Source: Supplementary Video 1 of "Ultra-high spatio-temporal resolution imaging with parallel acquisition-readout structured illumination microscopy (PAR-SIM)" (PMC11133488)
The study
The authors build a faster form of structured illumination microscopy, a super-resolution fluorescence method, by using mirrors to send successive patterned exposures to different areas of one camera sensor. They test it on beads, fixed cells and live cells.

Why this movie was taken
It is the live-cell demonstration. Untreated COS-7 cells are labelled with PK Mito Orange, a mitochondrial dye (grey; excited at 561 nm, 0.4 ms pattern exposure). Three recordings are stacked as Mov.1, Mov.2 and Mov.3; two correspond to the paper's Fig. 5 and one is additional, but which is which is not stated. The opening panels may be conventional widefield views rather than reconstructions; this is not labelled. White cross-shaped cursors mark places the authors want watched. The printed clock advances about 2.45 ms per frame (rolling reconstruction, about 408 frames per second). Scale bar 2 µm. The file ends with a graph of velocity against time, not cells.

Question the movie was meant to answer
Do mitochondria change in shape, position or contact with one another over milliseconds to seconds, and how fast do the marked parts move?

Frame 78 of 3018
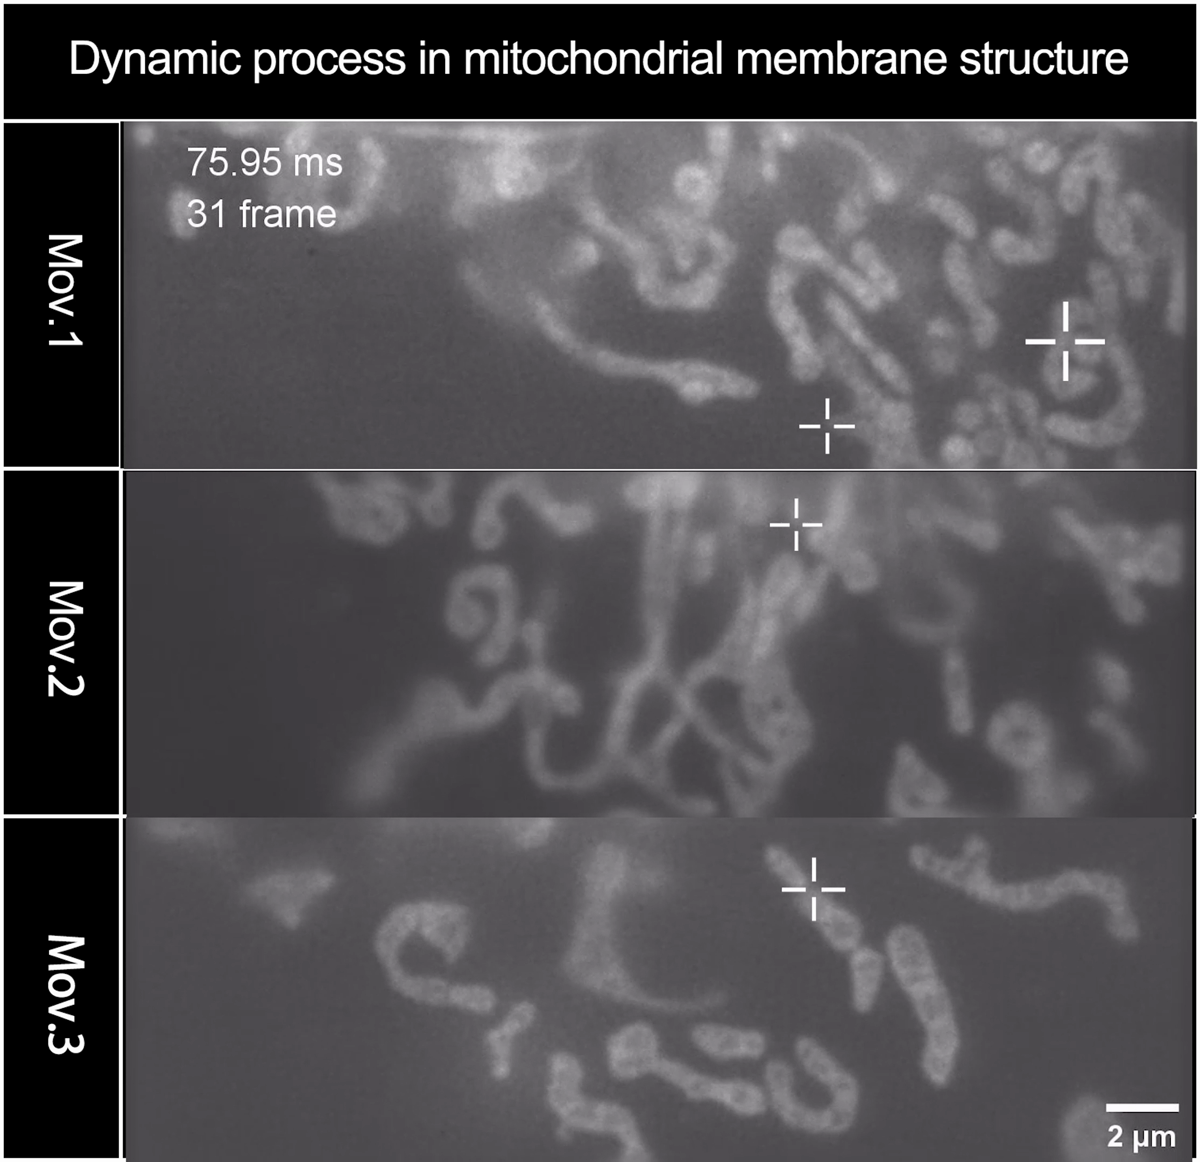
These COS-7 cells hold many separate and branching mitochondria, each a smooth outer membrane around an inner membrane folded into cristae, where respiration drives ATP synthesis. PK Mito Orange labels the inner membrane, so the signal maps that membrane and not the outer surface. From other work, kinesin and dynein pull mitochondria along microtubules, mitofusins and OPA1 fuse them, and Drp1 divides them, often where the ER wraps around the tubule. The recordings ask how far such motion, bending and contact can go within milliseconds, faster than most live imaging can follow.

At 76 ms the three fields show different arrangements. Mov.1 has crowded rods and hairpins beside one long, tapering mitochondrion with a swelling near its end. Mov.2 has thin tubules meeting at branch points or simply crossing, alongside curled and ring-like forms. Mov.3 has mostly short, well-separated mitochondria, and its cursor marks a chain of segments joined or nearly touching at narrow necks, which could be constrictions, end-to-end contacts or recent divisions. Dye retention suggests the inner membranes are probably still polarised, as expected in untreated cells. Cristae appear only as faint mottling, perhaps because this is a widefield view. One frame cannot show which parts are moving.

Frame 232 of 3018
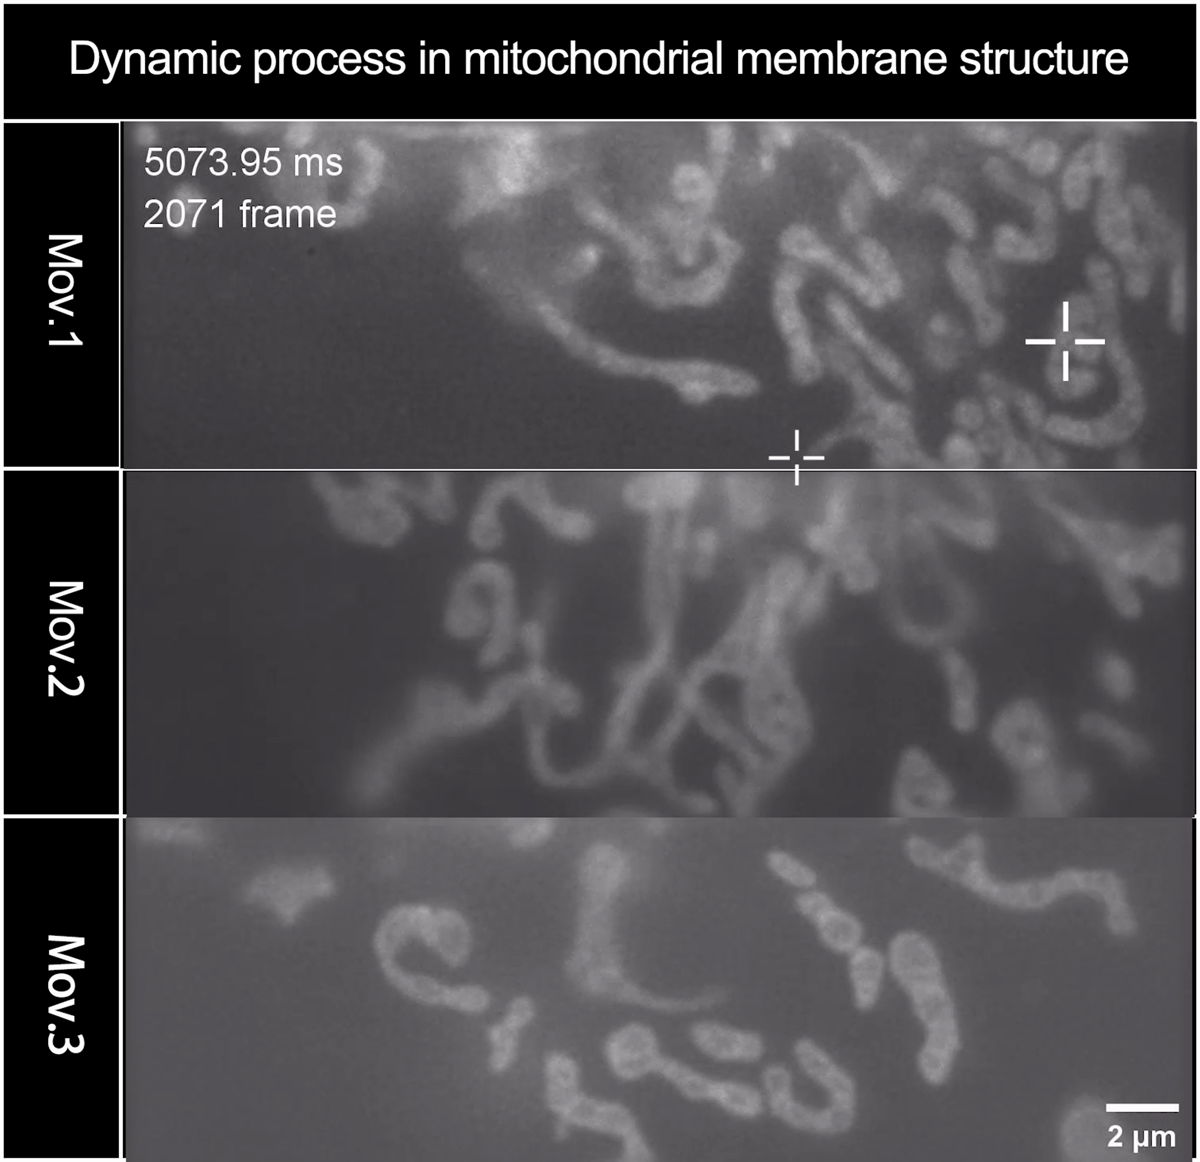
Over five seconds the mitochondria rework their tips and contacts while most tubule bodies stay almost in place, which suggests local pulling more than bulk cytoplasmic flow. In Mov.1 a thin inner-membrane tubule now curves out of the crowded cluster into open cytoplasm. The cursor following its end shifts about 1.2 µm, mostly after 1.7 s, roughly 0.3 µm/s in that phase. In Mov.2 another mitochondrion draws out a tapering tip at the second cursor. Both fit motor pulling along microtubules, or attachment to moving ER, though neither track is labelled.

The central crossing in Mov.2 keeps its four arms. The clear change lies just beside it, where a short finger that began in contact with a diagonal tubule has pulled away, leaving open cytoplasm between them; a loose contact or a broken junction would look the same. In Mov.3 the chain's end segment parts from its neighbour at about 2.5 s, within the open centre of the cursor, and the gap stays. This may be division, probably by Drp1, or two touching ends moving apart; the inner-membrane dye cannot show whether the outer membrane was cut.

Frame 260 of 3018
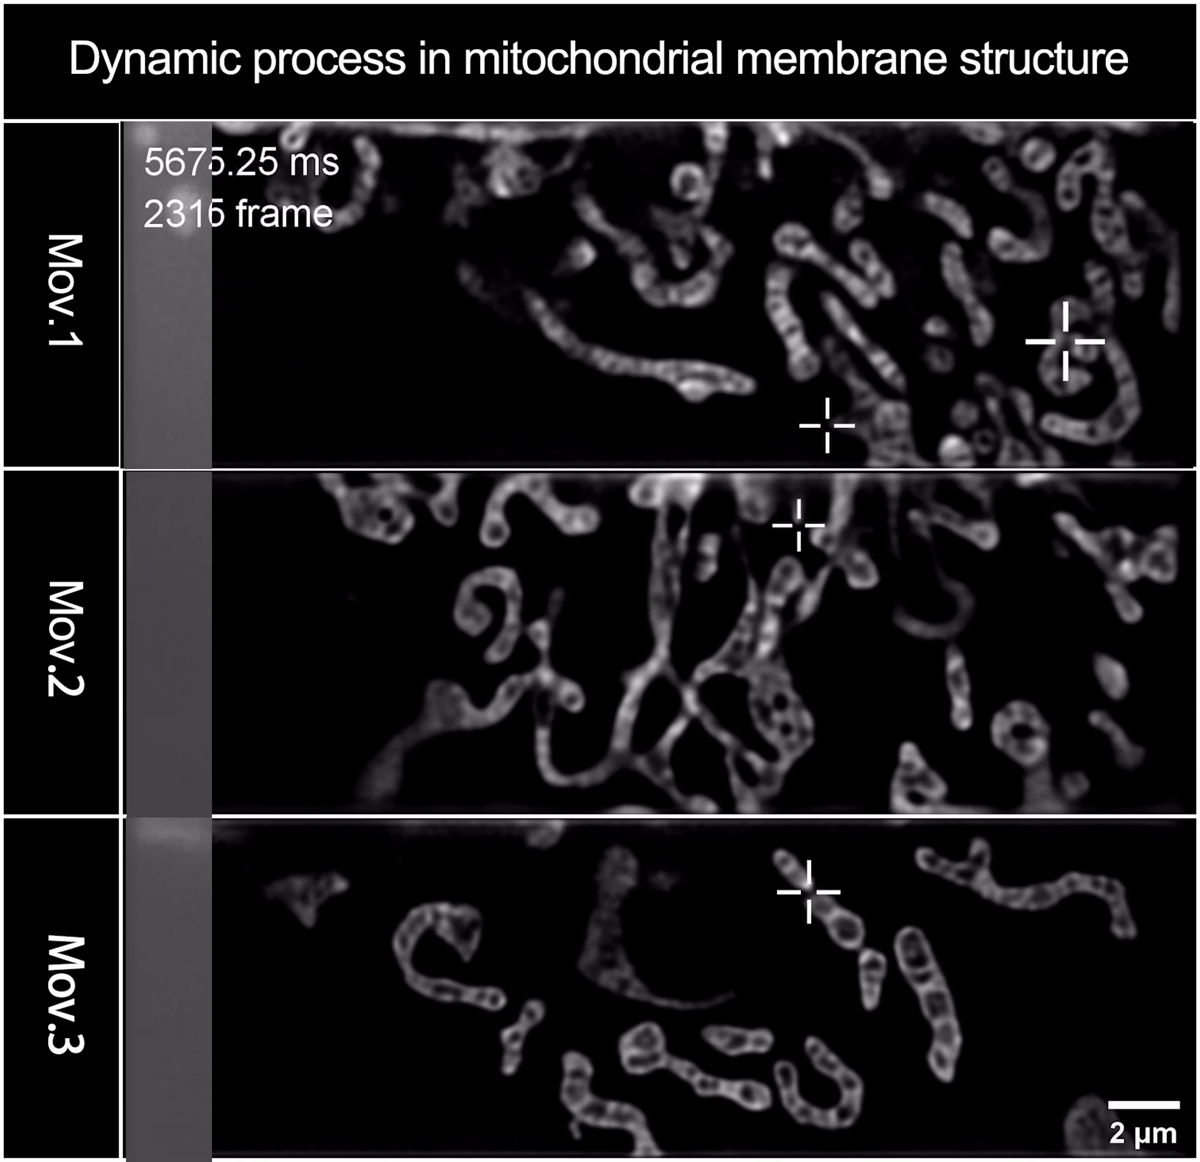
The mitochondria did not run their movements backward here. The recordings appear to be shown again from near their start, now reconstructed. The Mov.1 tip, the touching tubules in Mov.2 and the Mov.3 chain are back in their initial arrangement, so this is neither retraction nor refusion, and the printed clock, which mixes two views, cannot time it.

What this adds is inner-membrane organisation. The dye now outlines tubule edges and crosses the interiors as bands, clearest along the tapering Mov.1 mitochondrion and the stout rod beside the Mov.3 chain. These are probably stacked cristae, which pack respiratory complexes and ATP synthase into a small volume; the dark spaces between are probably matrix, though reconstruction can sharpen some periodicity. The faint mottling noted earlier was therefore blurred cristae. Swollen forms in Mov.2 hold larger dark spaces, suggesting locally sparse cristae. At the Mov.2 crossing only a thin, faint bridge reaches the neighbouring tubule, keeping a weak junction possible. In Mov.3 the neck shows through the open centre of the cursor as a narrow link of weaker dye, so the two segments start out touching or barely joined.

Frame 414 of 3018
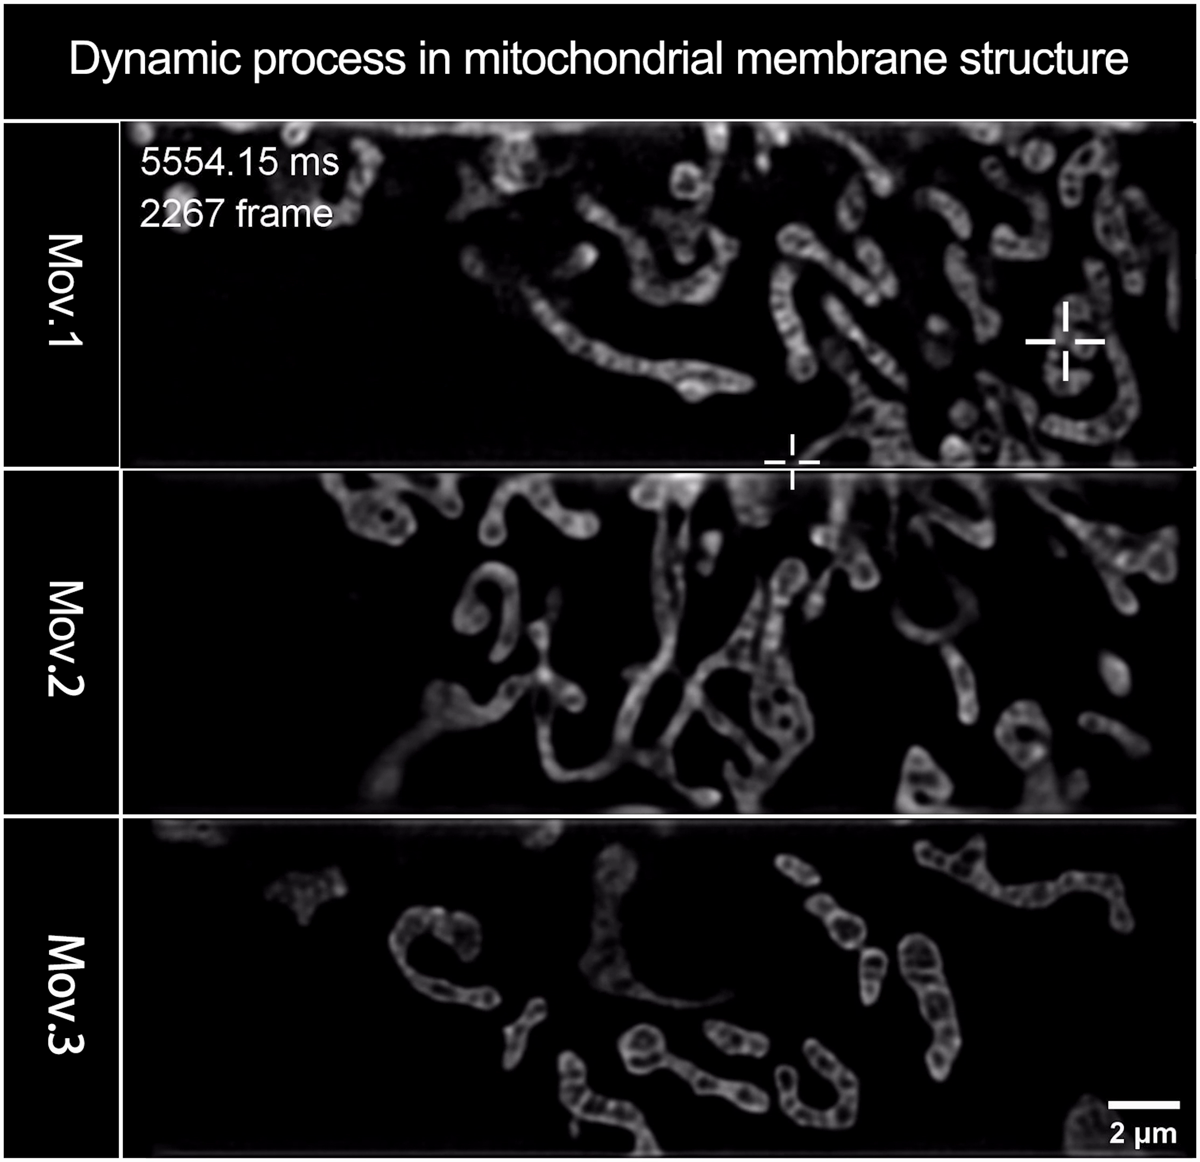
The mitochondria repeat the tip movements and contact changes seen in the first showing, now with the inner membrane resolved. In Mov.1 the crowded cluster again sends out a thin tubule. Its marked tip barely moves until about 2 s, then advances at roughly 0.3 µm/s, so sustained pulling by a motor or moving ER fits better than random jitter.

A curled mitochondrion in Mov.2 shows a briefer pull: its bend is drawn to a point from about 2.2 to 3.8 s, then rounds again by 4.6 s. Probably a motor or tether pulled on the membrane and let go, leaving membrane tension to restore the curve. The central crossing stays joined, and only its faint side bridge thins to a trace. Beside it, the finger lets go of the diagonal tubule between about 1.4 and 1.8 s and does not return.

In Mov.3 dye links the end segment to its neighbour until about 2.2 s, has gone by about 2.6 s, and does not come back, leaving closed ends that face a lasting gap. The inner membranes are then clearly separate. That fits division, but also two touching ends swinging apart, and the outer membrane remains unseen. The slight overall dimming is probably bleaching rather than depolarisation.

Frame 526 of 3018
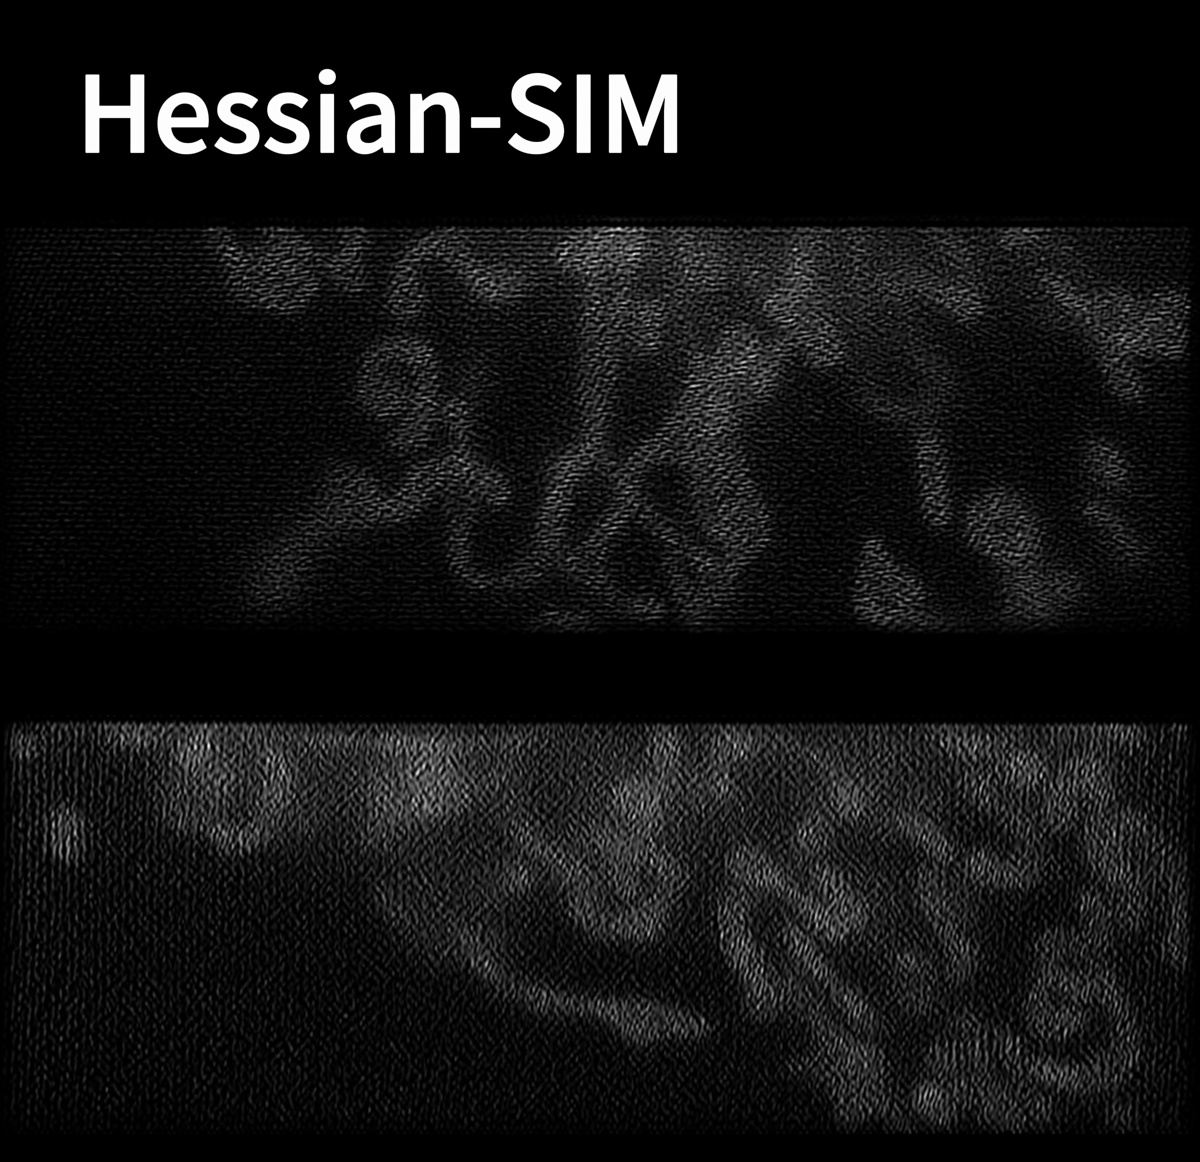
The mitochondria show no new behaviour here. The same recordings of Mov.2 and Mov.1 are being reprocessed with two other reconstruction methods, and no mitochondrion visibly shifts within this stretch. The Mov.1 cluster lacks its thin outgrowing tubule, so this is probably an earlier time point and not retraction. The curled Mov.2 mitochondrion looks almost ring-like, but its open side is simply not resolved, so it has not closed.

The comparison shows which biological details are secure. The long tapering mitochondrion with its swelling, the branching tubules and the larger rounded forms survive every reconstruction, so they reflect real organelle shape. The fine stripes do not: they run through empty cytoplasm as well as mitochondria, so here they are reconstruction noise, probably because so few photons arrive in 0.4 ms, and cannot be read as cristae. The earlier bands stayed within mitochondria against a dark cytoplasm, so they remain plausible cristae, but their exact spacing deserves caution. Nor can the Mov.2 crossing be judged as junction or overlap at this quality.

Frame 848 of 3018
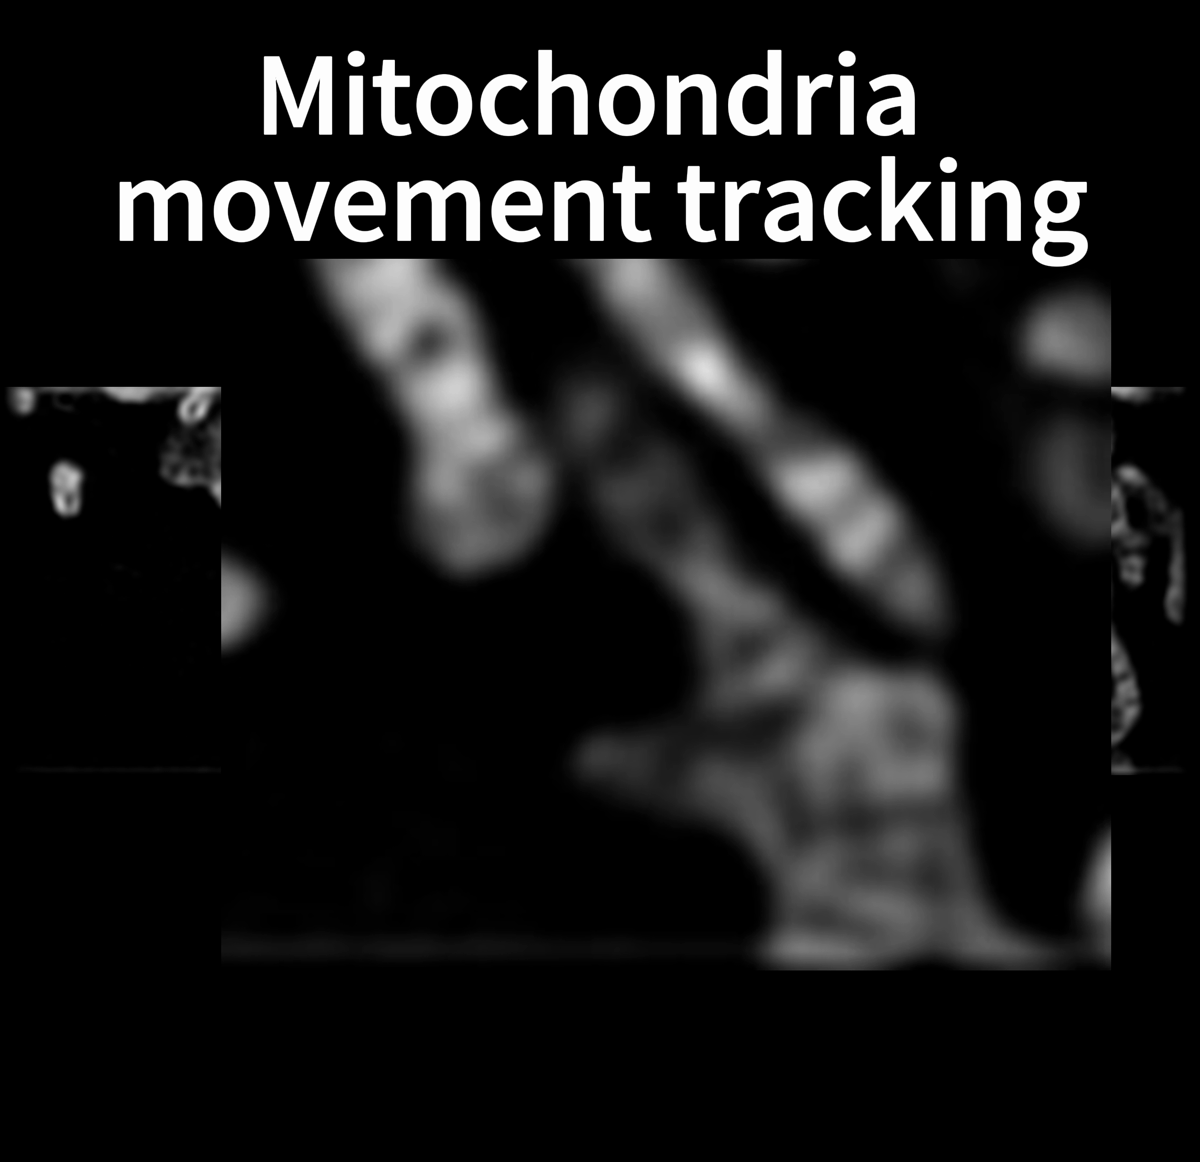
The mitochondria show no new movement here: the same early moment passes through the remaining reconstructions, the fade to dark is an edit and not loss of dye, and the Mov.1 cluster is then enlarged for tracking. The Mov.2 curl is resolved as an open hook.

The enlargement shows where the thin Mov.1 tubule probably starts. A broad inner-membrane body, either one wide mitochondrion or several overlapping, already carries a short, tapered point facing open cytoplasm. A taper like this fits force applied at one spot, probably by a motor or an ER contact, drawing membrane out against its tension, though a still shape cannot prove pulling. The point is dimmer than the body, probably because it holds less inner membrane and fewer cristae, or lies partly out of focus. The neighbouring rod keeps broad crosswise bands confined to its interior, consistent with clustered cristae.

